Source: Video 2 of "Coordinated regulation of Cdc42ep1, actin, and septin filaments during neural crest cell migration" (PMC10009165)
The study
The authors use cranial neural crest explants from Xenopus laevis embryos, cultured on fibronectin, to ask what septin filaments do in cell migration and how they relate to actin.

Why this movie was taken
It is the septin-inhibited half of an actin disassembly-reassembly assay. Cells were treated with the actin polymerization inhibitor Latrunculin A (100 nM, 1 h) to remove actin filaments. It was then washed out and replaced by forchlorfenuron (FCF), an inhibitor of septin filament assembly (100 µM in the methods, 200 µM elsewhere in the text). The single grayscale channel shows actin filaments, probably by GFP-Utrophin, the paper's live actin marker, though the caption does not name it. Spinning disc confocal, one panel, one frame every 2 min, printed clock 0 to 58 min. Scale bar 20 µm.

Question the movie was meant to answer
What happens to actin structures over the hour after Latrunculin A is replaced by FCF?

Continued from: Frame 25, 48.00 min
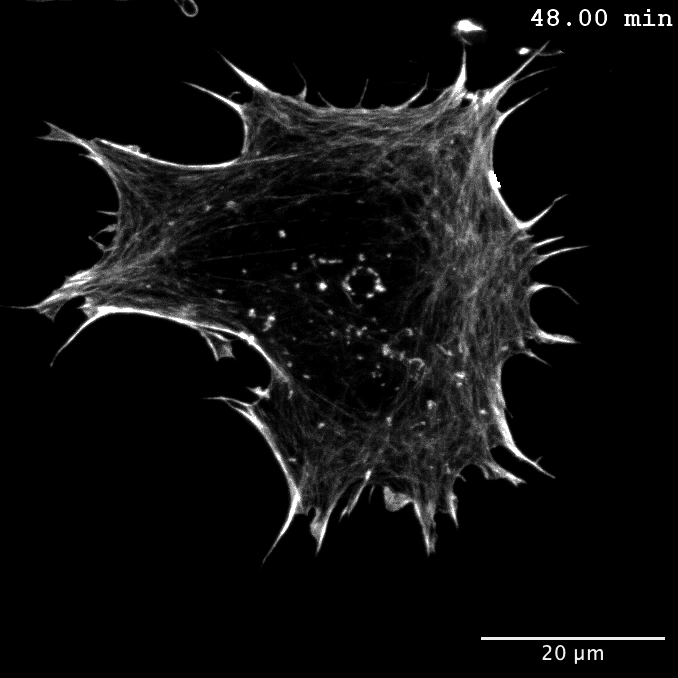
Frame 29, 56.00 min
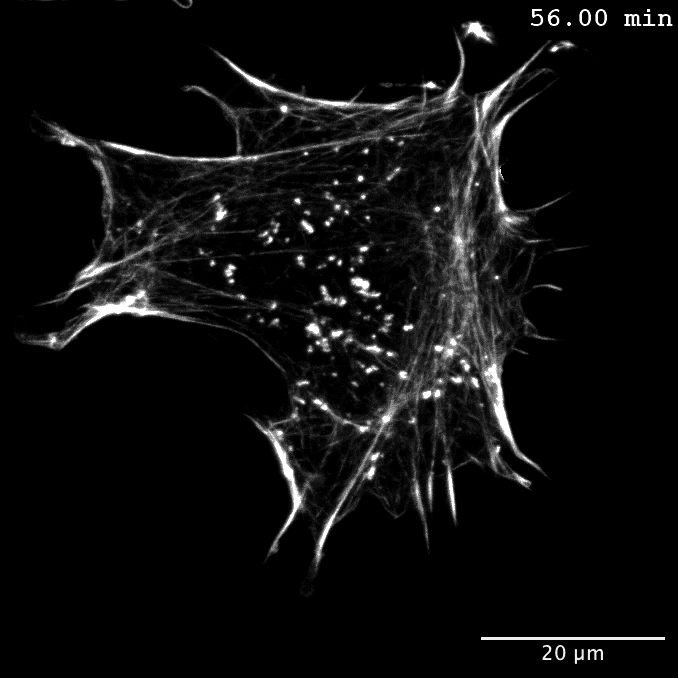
The cell first orders its peripheral actin, then loses much of its fine network and fills its centre with foci. Through 54 min, the right-hand mesh draws into a narrower band of nearly parallel, stress-fibre-like bundles, and another bundle reaches a lower spike, probably through myosin tension and crosslinking. The fine mesh of the arm and upper body already begins to thin between 50 and 54 min. By 56 min the loss deepens in the upper body and reaches the lower margin, where typical mesh signal halves. In the same 2 min bright foci nearly double in number through the centre, and the cortical cable under the arm thins toward the cell body.

Thick bundles and most corner processes persist, as expected if dynamic filaments disassemble faster than crosslinked, tensed ones. The foci recall the Latrunculin-treated start, so a sudden block of polymerization is possible, perhaps from an unstated drug change; delayed FCF stress is another guess, and the earlier thinning suggests some failure had begun before the abrupt step. A focus shift is an unlikely cause, because an external fragment beside the upper margin stays sharp and in place.

The central ring stayed at one site as separate beads until 54 min, then gave way to clumps, modestly favouring a podosome-like rosette over my macropinosome reading. My 48 min picture of increasing order no longer holds for the fine mesh.

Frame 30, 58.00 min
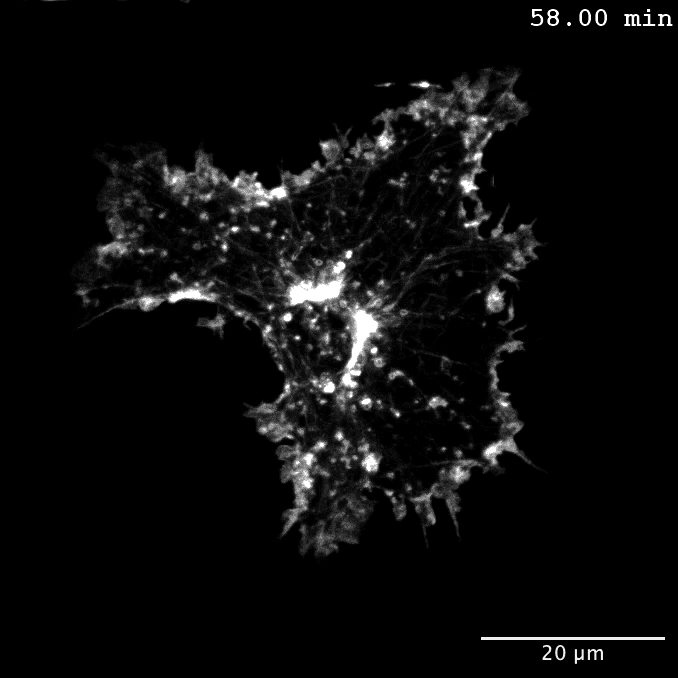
The cell has dismantled most of its tensed actin system, extending the failure already under way by 56 min. Most thick marginal cables and the stress-fibre-like bundles on the right are gone, so the crosslinked bundles that I thought were resistant mostly just lagged behind the mesh; one shortened thick bundle survives along the underside of the left arm. Two dense aggregates, about 6 and 8 µm long, now sit centrally with fine strands radiating from them. The marker's signal has dropped about fourfold on the right side and more than doubled in the centre, while its total has fallen by only about a sixth, so much of the actin has probably moved inward rather than disassembled. Myosin probably pulled severed or weakened bundles there.

The actin-marked footprint has shrunk by about 15%. The upper margin has drawn in by about 5–11 µm between its corners and the long arm tips are lost, yet the upper-right corner region stays spread and a few lower spikes hold their sites, so some adhesion persists. Frilly, mesh-filled lobes replace the taut arcs; they could be new ruffles, which would argue against a complete polymerization block, or collapsed membrane folds. Micrometre-scale rings may be coated vesicles.

FCF did not prevent extensive bundling earlier, but this collapse could reflect late FCF toxicity, since in other cells the drug lowers mitochondrial respiration and ATP (PMC10931130), or an unstated drug change or a gap in recording.

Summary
Neural crest cells turn actin over continually. Branched networks spread the edge, while crosslinked, myosin-tensed bundles pull between adhesions. Latrunculin had left this cell with only scattered actin foci at 0 min. Within 2–4 min of the start the foci enlarged into asters and were joined by cables, as in other cells washed free of Latrunculin (PMC5070803), and the total marker signal levelled off by 8–10 min. By 10 min marginal arcs and lengthwise arm bundles had formed, but interior clumps remained and an arch at 12 min collapsed by 14 min. From about 16 min the cell linked peripheral bundles into a longer belt. It then spread its actin-marked footprint from about 1,200 to 1,850 µm² between 18 and 38 min, extending corners while the edges between them bowed inward, probably under tension. After 40 min the right-hand band gained alignment without gaining signal, while central actin stayed sparse and clumped. Mesh began thinning by 54 min, foci nearly doubled by 56, and by 58 most bundles had gone, leaving two central aggregates and frilly margins. Myosin, Arp2/3 and adhesions were unlabelled, so their roles are inferred from other cells.

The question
In this cell actin reassembles under FCF, first as foci and asters (2–4 min), then as cables and arcs (6–16 min), then as a mesh with extensive peripheral bundles (28–54 min). Cell-wide parallel stress fibres never form, and the network collapses at 56–58 min. The control movie helps. Its cells align actin about as poorly at 10 min, but parallel stress fibres cross them from about 28 min. A local alignment score (0 to 1, 8 µm windows) rises from 0.18 to about 0.42 by 56 min, against 0.18 to 0.29 in this cell by 54 min. Control cells also keep bright interior bodies to 60 min, so persistent clumps are not specific to FCF. None of the control, untreated or Septin7-knockdown actin movies shows a comparable collapse up to 60 min. The difference therefore lies in long-range alignment and late stability, not in whether actin regrows. This is one isolated cell against one field of touching, brighter cells, with early control frames out of focus, so onset rates cannot be compared. Septins are unlabelled, and FCF can act independently of septins (PMC7016606).

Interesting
1. The cell loses fine mesh by 56 min and most thick bundles by 58 min, and its actin shifts to the centre while total signal falls only about a sixth. An external fragment stays sharp, so this is not loss of focus. Delayed septin-dependent failure, energy loss (FCF lowers ATP in other cells, PMC10931130) or renewed polymerization block could explain it. I am sure of the collapse, not of its cause. Check the raw time stamps and drug log, then compare FCF in control and septin-depleted cells, with ATP measurement and blebbistatin.

2. Regrowth starts at surviving foci, many along the margin. In other cells, filaments grow from Latrunculin-induced nodes holding the formin DAAM1 (PMC5070803), so held nucleators are plausible here. I am fairly confident of the location but not of the mechanism. Image foci with DAAM1, Arp2/3 and paxillin markers, and inhibit each nucleator during washout.

3. Actin rings form repeatedly: one at the left cable base (18 min) closed to a focus and moved inward, while a central one (42–54 min) faded and returned at one site. The first may be macropinocytic, the second podosome-like; confidence is low to moderate. The Septin7-knockdown movie also shows small actin rings, so they need not be drug artefacts. Test with dextran uptake, a membrane marker, and cortactin or vinculin labelling.

